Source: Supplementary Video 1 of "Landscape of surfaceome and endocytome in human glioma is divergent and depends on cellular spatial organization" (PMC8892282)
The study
The authors tag proteins exposed at the surface of glioma cells and tumours with a membrane-impermeable biotin reagent, then profile proteins resident at the surface and proteins taken into the cell, by mass spectrometry and imaging.

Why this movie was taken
It is part of testing the labelling method in live cells. Patient-derived primary human glioblastoma cells (U3082) were transfected with CD63-mCherry, a marker of endolysosomal vesicles (magenta), and surface-biotinylated; biotinylated proteins are green. Endocytosis was started 45 min before imaging began, so the printed 0 min is not the start of endocytosis. Single panel, live Airyscan confocal imaging. The legend gives one image every 11 s for 27 min; the file has only 75 frames, so the frame interval in this file is uncertain (about 22 s if evenly spaced over the printed clock, 0 to 27 min). No scale bar is visible.

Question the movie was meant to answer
Where are the biotin-labelled proteins over this period, and how does their position relate to CD63-marked vesicles?

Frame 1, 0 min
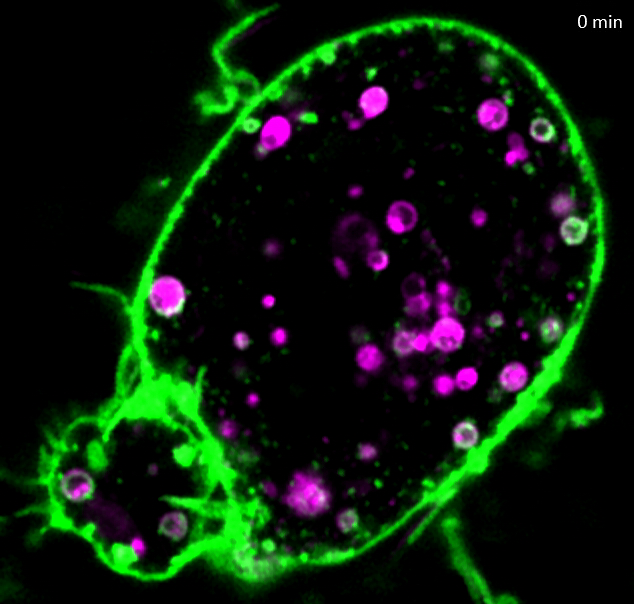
Glioblastoma cells continually internalise patches of plasma membrane, and the proteins in them pass through early endosomes to be recycled to the surface or sent on to late endosomes and lysosomes. CD63, a tetraspanin, is enriched in those late compartments, both on the limiting membrane and on vesicles budded into the lumen. Because the biotin reagent cannot cross membranes, biotin inside an intact cell should mark protein that was at the surface during labelling, so the movie asks how far this cohort has travelled.

After at least 45 min of endocytosis, the cohort is split. Much of it still outlines the large rounded cell, its thin protrusions, and the folded membrane of the smaller neighbouring cell or lobe. Small biotin puncta without evident CD63 lie in the cytoplasm, probably early or recycling carriers. Several large CD63 vesicles already carry biotin, often as a rim, suggesting that cargo has reached their limiting membrane by fusion or maturation. Many of these sit near the cell edge. In the central cluster two vesicles have a weak, patchy biotin rim, largely masked by their strong CD63, while many others show little or no biotin, so delivery is uneven. CD63 itself varies from rings to filled bodies, consistent with differing luminal content. A single optical section cannot exclude that some peripheral biotin structures are still-connected surface folds.

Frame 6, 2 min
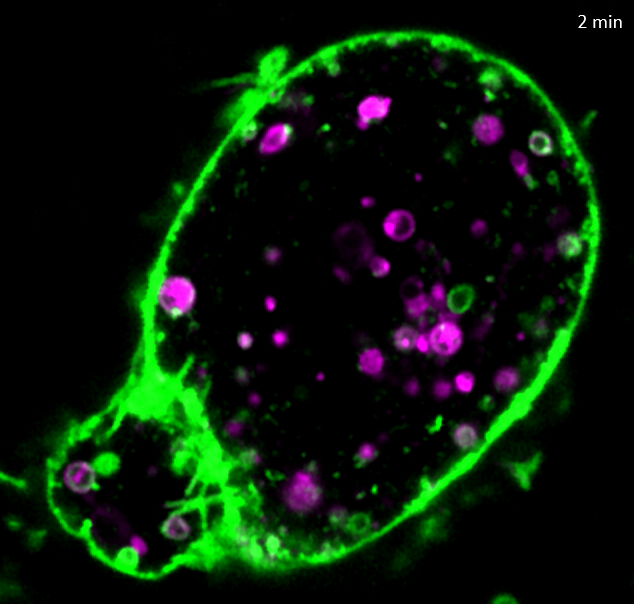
Within these two minutes the endocytic system keeps sorting and making contacts, without a clear shift of the biotin-labelled cohort into CD63 compartments. The small biotin carriers relocate between successive frames, whereas most large CD63 vesicles stay near their places, as expected if small carriers travel on microtubules and bulky late endosomes are more constrained.

Near the upper left edge, a pair of CD63-poor biotin vesicles comes up against an elongated CD63 vesicle; the pair is then no longer seen beside it, and a biotin patch marks that end of the CD63 vesicle. This fits docking, perhaps fusion, but one vesicle may simply have moved away or out of the optical section.

Beside the central cluster, a biotin ring with little CD63 becomes distinct, probably by entering focus, showing that some large biotin-bearing endosomes are CD63-poor. Outside, the bent protrusion at the upper left folds down into a compact mass against the cell, so the labelled surface is also being remodelled.

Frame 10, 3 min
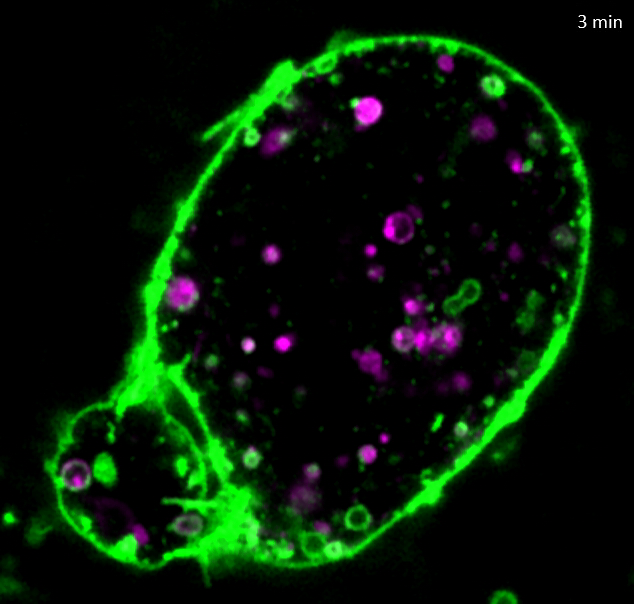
The CD63-poor biotin endosome beside the central cluster is changing shape: it stays a rounded ring for most of this interval, then elongates and pinches into a dumbbell within about one or two frames. A constriction this fast suggests membrane being pulled apart by motors or cut by a fission machinery, as in endosomal sorting elsewhere. The two lobes still appear joined, so division is not shown, and a second vesicle docking from outside the section would look similar.

More biotin rings with little CD63 become distinct along the lower edge of the large cell, probably large early endosomes or macropinosomes, though some may have entered focus. Most central CD63 vesicles still carry little biotin.

At the border with the small neighbour, the dense labelled folds open into two membranes with a clear gap between them. This favours a separate cell over a lobe, although a deep infolding remains possible, and shows that surface biotin still reports active membrane remodelling.

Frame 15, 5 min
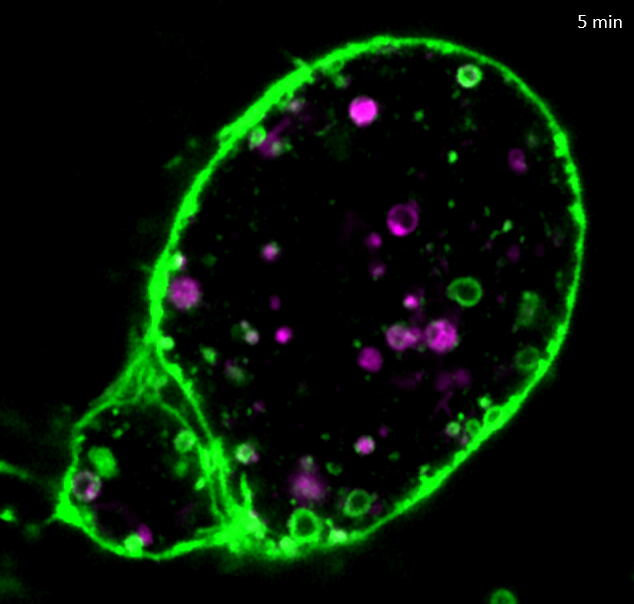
The constricted, CD63-poor biotin endosome beside the central cluster becomes one vesicle again: its lower lobe shrinks to a small bud as the upper lobe enlarges, and about one frame later a single ring remains. That ring is nearly the same size as the ring before the constriction, with a section area within a few percent, so a reversible constriction of one endosome fits best. Elsewhere, motors and coats pull endosomal membrane into necks that can relax if they are not cut. Loss of a small piece out of the section cannot be excluded, but neither completed fission nor fusion of two endosomes is needed. By 5 min a new lobe bulges from its side, so the membrane is still being worked on. The vesicle still lacks evident CD63, so even large size does not signal arrival in a late compartment.

On the bright CD63 vesicle near the upper edge, an attached biotin punctum is no longer seen late in the interval, with no clear biotin gain on its partner, so contact alone does not demonstrate delivery. The central CD63 vesicles carry at most thin, weak biotin rims.

At the neighbour's border, the packed membrane at the upper junction fans into separate strands, and the inward projections shorten. Probably actin-driven folds are being rearranged, carrying surface biotin with them.

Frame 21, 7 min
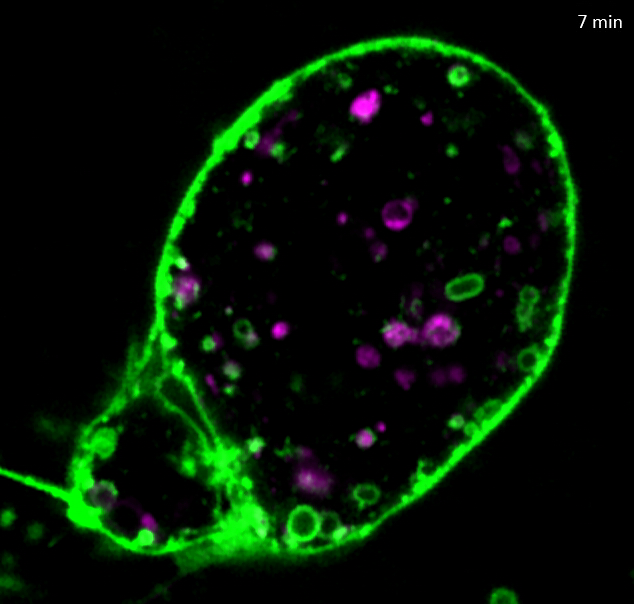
The CD63-poor biotin endosome beside the central cluster keeps changing shape without dividing in view. The lobe on its side dims and drifts partly out of the section while the remaining ring shrinks and turns oblong; then, about three frames after the lobe appeared, one capsule forms and holds its shape to 7 min. The simplest reading is one flexible endosome that again pushes out a lobe and draws it back in, with enough spare membrane for its volume to stay elongated. Motor pulling, fluid loss or rotation of an oblong vesicle could also give the capsule. It gains no evident CD63, and the central CD63 vesicles still show only weak biotin rims.

The bright CD63 vesicle near the upper edge turns from round to angular and stays irregular, showing that late compartments are also being deformed. A small CD63 body later appears nearby, but no budding is seen, so it may have entered focus.

In the neighbour, a rounded biotin vesicle beside the shared border is lost as a distinct ring while labelled membrane there thickens into a dense cluster. It may have joined this mass or left the section, so recycling is not shown. The folds at the upper junction meanwhile open into fewer strands.

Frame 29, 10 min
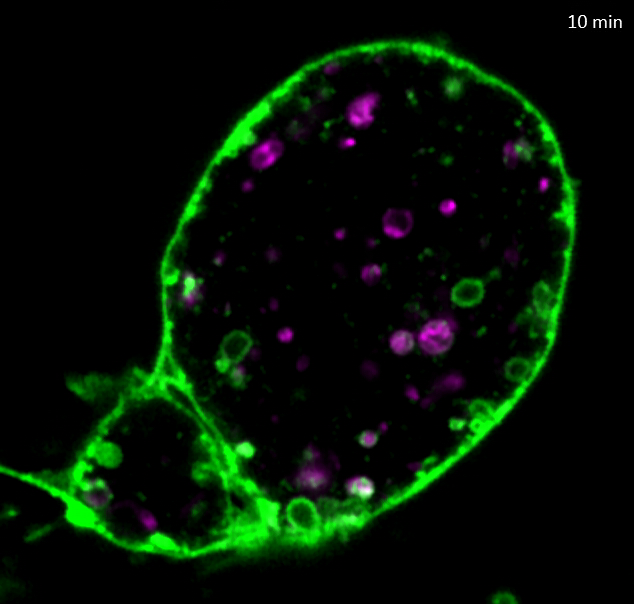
The CD63-poor biotin endosome beside the central cluster now behaves like a sorting endosome. Early in the interval it extends a thin biotin-bearing tubule from one end, about two thirds of the vesicle's diameter long, and still holds it at 10 min. Meanwhile the body rounds from a capsule toward a ring while its section area hardly changes. Spare membrane moving into the tubule would round the body this way. In other cells retromer-bearing tubules draw membrane from macropinosomes for recycling (PMC8325962); scission is not shown here.

Near the lower edge, a CD63 vesicle comes up against a CD63-poor biotin ring. The vesicle is already rich in biotin when they meet, and the ring does not vanish cleanly: it flattens into a dim profile between the vesicle and the border while the vesicle brightens in both markers. Contact and exchange are possible, but deformation of the ring and a vesicle moving into focus explain this as well, so delivery is not shown.

The bright CD63 vesicle near the upper edge stretches out a short tail, and in the next frame a separate elongated CD63 body lies at its tip and persists. This may be fission of a late compartment, or a body entering the section.

At the neighbour's border, the dense membrane cluster thins into nearly parallel membranes, so that thickening was temporary.

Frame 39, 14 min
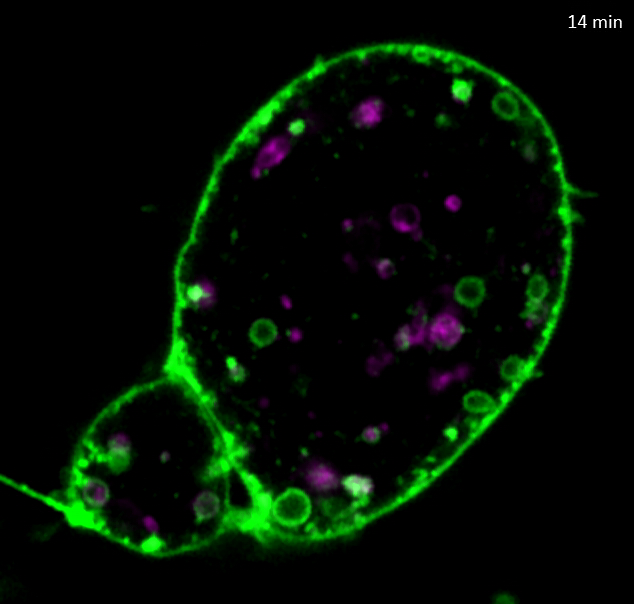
A compact biotin carrier leaves a CD63-poor endosome and reaches a late compartment. Just inside the large cell's border, above the neighbour, the carrier sits against a biotin ring, about twice as bright as the ring's membrane. The ring puts out a thin side arm, then stretches into a thick tubule that still reaches the carrier. Within about one frame the tubule draws back, the ring rounds, and the carrier stands alone. This fits scission of a cargo-rich bud, or release of a separate vesicle that had been held there. The carrier can be followed frame by frame as it comes against a vesicle carrying both CD63 and biotin, and it remains attached at 14 min. That is docking; mixing is not yet seen, and the partner held biotin beforehand.

The sorting endosome beside the central cluster keeps its tubule for most of the interval. The tubule fades once and returns, lies close to a small CD63 body at its tip for several frames, and dwindles to a faint thread by 14 min. Retraction, scission or loss of focus could thin it.

In the neighbour, a vesicle carrying both markers becomes distinct beside the shared border, probably by entering focus, and a CD63 vesicle comes to abut a biotin-filled body without visible mixing. The outer protrusion disappears from the section, and the facing membranes draw together above while a gap opens below, as expected for a flexible cell–cell contact.

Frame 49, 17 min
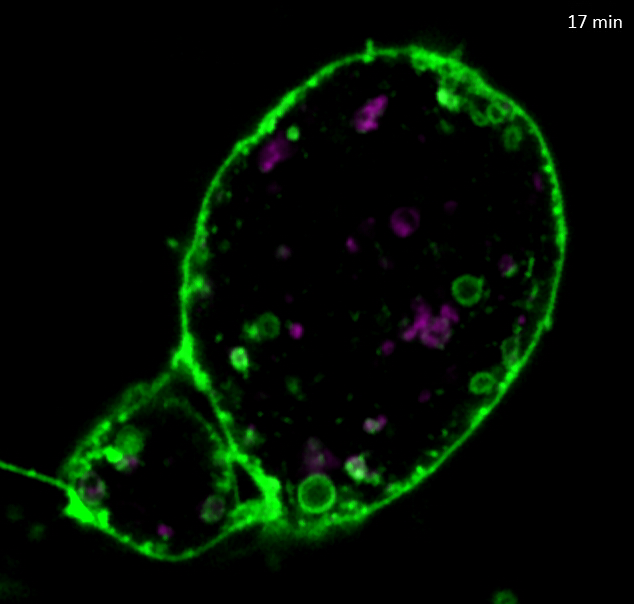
Cargo transfer to a CD63 vesicle now has its best support. Above the neighbour, the docked biotin carrier and a second punctum on the two-marker vesicle stop being distinct over about two minutes, leaving one rounded body with a bright biotin rim. Biotin at the site does not fall, so the puncta probably did not just leave. This fits docking followed by merger, although rotation could hide a punctum.

At the large cell's border farthest from the neighbour, labelled membrane starts to pile up. A CD63-poor ring stretches into a capsule, a second elongated profile appears beside it, and by 17 min several smaller rings lie under a thickened biotin band. Bulk uptake or serial fission is plausible, but bent tubules or surface folds cut by the section would look similar.

The large ring near the lower edge buckles into a triangle within two frames, then rounds up; elsewhere young macropinosomes are squeezed like this as they leave cortical actin (PMC8590015). The sorting endosome's tubule lengthens again, folds back along the vesicle's side, and ends as a short hook with loose puncta beside it, which may be tubule fragments.

The central CD63 cluster becomes branched and, apart from brief biotin patches on one side, stays biotin-poor. The facing cell membranes, close at 14 min, peel apart along the upper contact.

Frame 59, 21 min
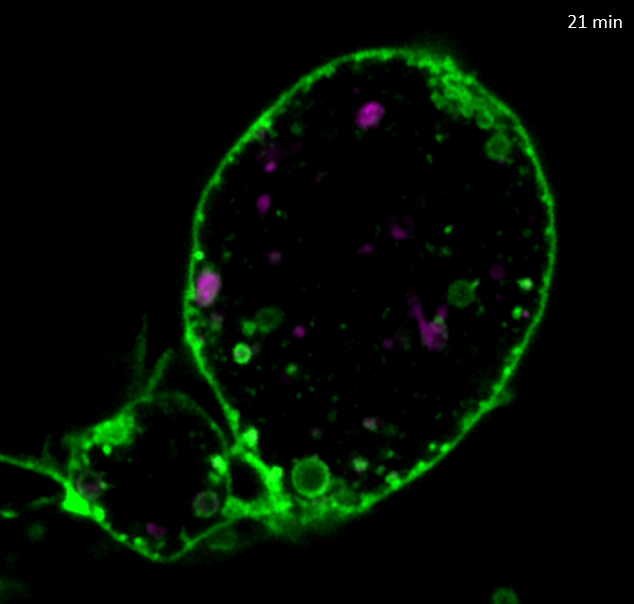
The large cell keeps gathering surface-labelled membrane at its border farthest from the neighbour. The band of 17 min grows into a crowded mass of small biotin rings and short profiles under the plasma membrane, mostly without CD63, while a faint labelled haze lies just outside. Neighbouring stretches of border do not thicken. A local burst of ruffling and bulk uptake would give this, but a folded surface still open to the outside cannot be excluded, because surface biotin labels both.

The neighbour partly releases its contact with the large cell. Its labelled upper strand still bridges to the large cell's border at 20 min, but by 21 min that end is free and two thin projections stand outward. Loss of adhesion under cortical tension probably freed them, although one could be newly extended. Inside the neighbour, a rounded biotin body disappears into a dense membrane mass near the surface by 19 min, possibly by clustering or fusion.

The branched central CD63 cluster resolves into a forked tubular form; one biotin patch lies at the fork, but most of its membrane remains biotin-poor. The sorting endosome's ring fills in to a disc with a short tubule, so the section now probably grazes its top. A large CD63 body with biotin brightens beside the left border between 18 and 20 min, probably entering focus, and adds overlap without showing new delivery.

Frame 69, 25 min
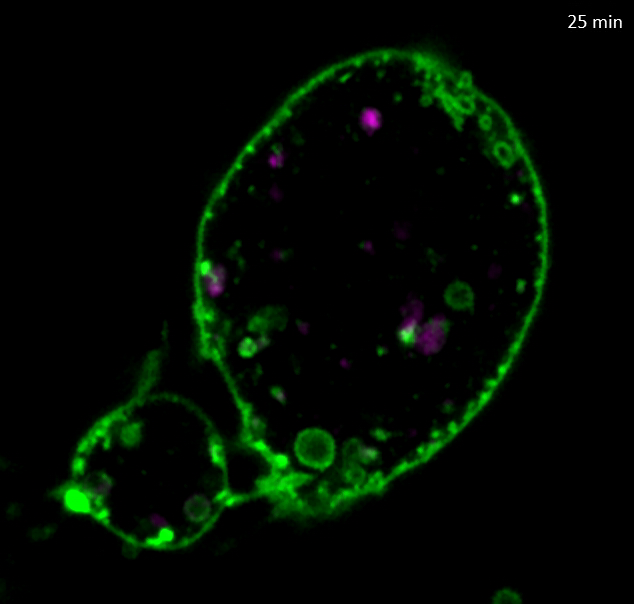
Late compartments have biotin-bearing partners, but mostly by contact rather than mixing. In the central CD63 cluster, the fork gives way to a rounded body by 22 min, and within about one frame a vesicle carrying strong biotin and CD63 is seen against it. A vesicle with both markers occupied this side of the cluster until about 14 min, and patches showed there since, so this is probably an old partner returning to the section rather than a new arrival. It fades and brightens, but is still distinct at 25 min. Beside the left border, a biotin punctum joins the CD63 body, which looks smaller and patchier.

The crowded biotin membrane at the border farthest from the neighbour persists. At its edge a CD63-poor ring widens until about 23 min, then narrows and turns oblong, as an endosome filling and draining, or one crossing the section, would do. Small biotin carriers also begin to collect inside the border beside the neighbour's upper projection. The sorting endosome loses its tubule again and ends as a dim disc.

The neighbour rounds up, probably through cortical tension. Its long outer process is no longer seen by 22 min, and its lower attachment thins to a narrow strand. The release noted at 21 min was not final: the upper projection arches back to the large cell at 23 min, then stands free by 24 min, while the upper contact opens, closes and reopens.

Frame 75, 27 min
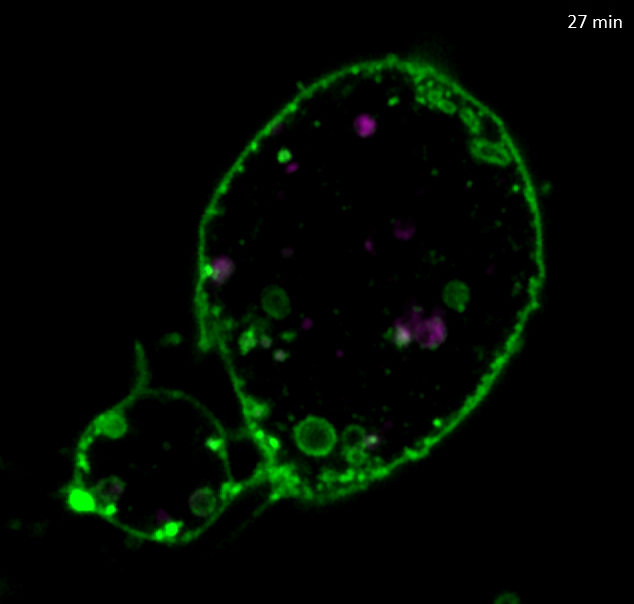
After at least 72 minutes of endocytosis, the biotin cohort remains spread across the plasma membrane, CD63-poor endosomes and only some CD63 vesicles. In the central cluster, the docked partner ends with its two markers more balanced, yet still distinct. Its biotin had swung as widely between frames before, so this need not be exchange. The large CD63 body beside it keeps little biotin, as does the rounded CD63 vesicle near the upper edge.

Above the neighbour, the two-marker vesicle loses its round outline and lies among several smaller biotin bodies, some with CD63. For one frame a biotin tubule beside it reaches a CD63 punctum; next, a body carrying both markers lies there. That is a candidate contact between early and late compartments, though a passing two-marker vesicle could explain it. Biotin carriers keep crowding inside the nearby border.

At the border farthest from the neighbour, the subcortical biotin mass persists. At its edge a single small CD63-poor ring gives way within about one frame to a wider elongated profile that stays. Either endosomes fused or a bent tubule came into the section.

The neighbour's upper projection broadens into a sheet, bends toward the large cell, then shortens to a spike, probably through actin-driven ruffling. A biotin fragment remains in the gap, but severing is not shown. The lower attachment thickens again, so the separation remains incomplete.

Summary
Glioblastoma cells carry surface protein inward on internalised membrane, then sort it for recycling or delivery to late, CD63-rich compartments. At 0 min, at least 45 min into endocytosis, biotin-labelled protein already occupied the plasma membrane, small CD63-poor carriers and some CD63 vesicles, often as a rim. Small carriers moved between frames, while large vesicles mostly stayed near their places. One CD63-poor endosome beside the central cluster constricted and relaxed to its former size by 5 min, then held a tubule from about 7 to 14 min that later folded back, shortened and was lost. The clearest route toward a late compartment ran from 11 to 16 min: a compact biotin carrier left one endosome, docked on a vesicle with both markers, and stopped being distinct. From about 15 min, biotin-rich, mostly CD63-poor rings and folds piled up under the border farthest from the neighbour and stayed to 27 min. The central CD63 cluster branched by 17 min and had a rounded body by 22 min. Meanwhile the smaller neighbour rounded and partly lost contact with the large cell, remaining attached below at 27 min.

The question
The movie answers this partly. Biotin-labelled proteins stay on the plasma membrane and in internal vesicles throughout, and their relation to CD63 is partial overlap. About half of the CD63 bodies detected inside the cells carry biotin above their surroundings, against about a tenth for randomly placed outlines, and this share shows no trend from 0 to 27 min (40–54%). Large biotin rings lack evident CD63, and in the central cluster biotin is mostly a weak rim. Overlap therefore preceded imaging and no net shift into CD63 compartments is established. Over the movie the CD63 signal falls about twelvefold and biotin about threefold, probably mainly by bleaching, so late "CD63-poor" readings are weaker than early ones. Transfer at 11–16 min is plausible but unproven; the contact at 7–10 min involved a vesicle that already held biotin, and the late partner in the central cluster was probably there before.

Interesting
First, labelled membrane under the border farthest from the neighbour rises from about a tenth to a third of the local surface level between 11 and 24 min, while neighbouring border does not. A local burst of ruffling and macropinocytosis could do this. Confidence is high for the accumulation, low for uptake, because folds still open to the outside carry the same biotin. Stripping surface biotin during imaging, with fluid-phase dextran and an actin reporter, would separate them.

Second, the sorting endosome's tubule lasts about seven minutes, far longer than a quick budding event, and its tip often lies near a CD63 body. Recycling, or a contact with a late compartment, is possible. Confidence is high for the tubule, low for its function, since the vesicle later leaves the best plane. Imaging retromer or sorting nexins with a recycling cargo, and retromer depletion, would test it.

Third, the large cell narrows by about a fifth and shortens by about a tenth between 2 and 26 min as the neighbour rounds and pulls away. Contraction, volume loss or light stress could contribute. Confidence is low: two labelled endosomes turn from rings to discs, so the section is shifting through parts of the cell. Three-dimensional volume imaging, low-light controls and myosin inhibition would separate these.

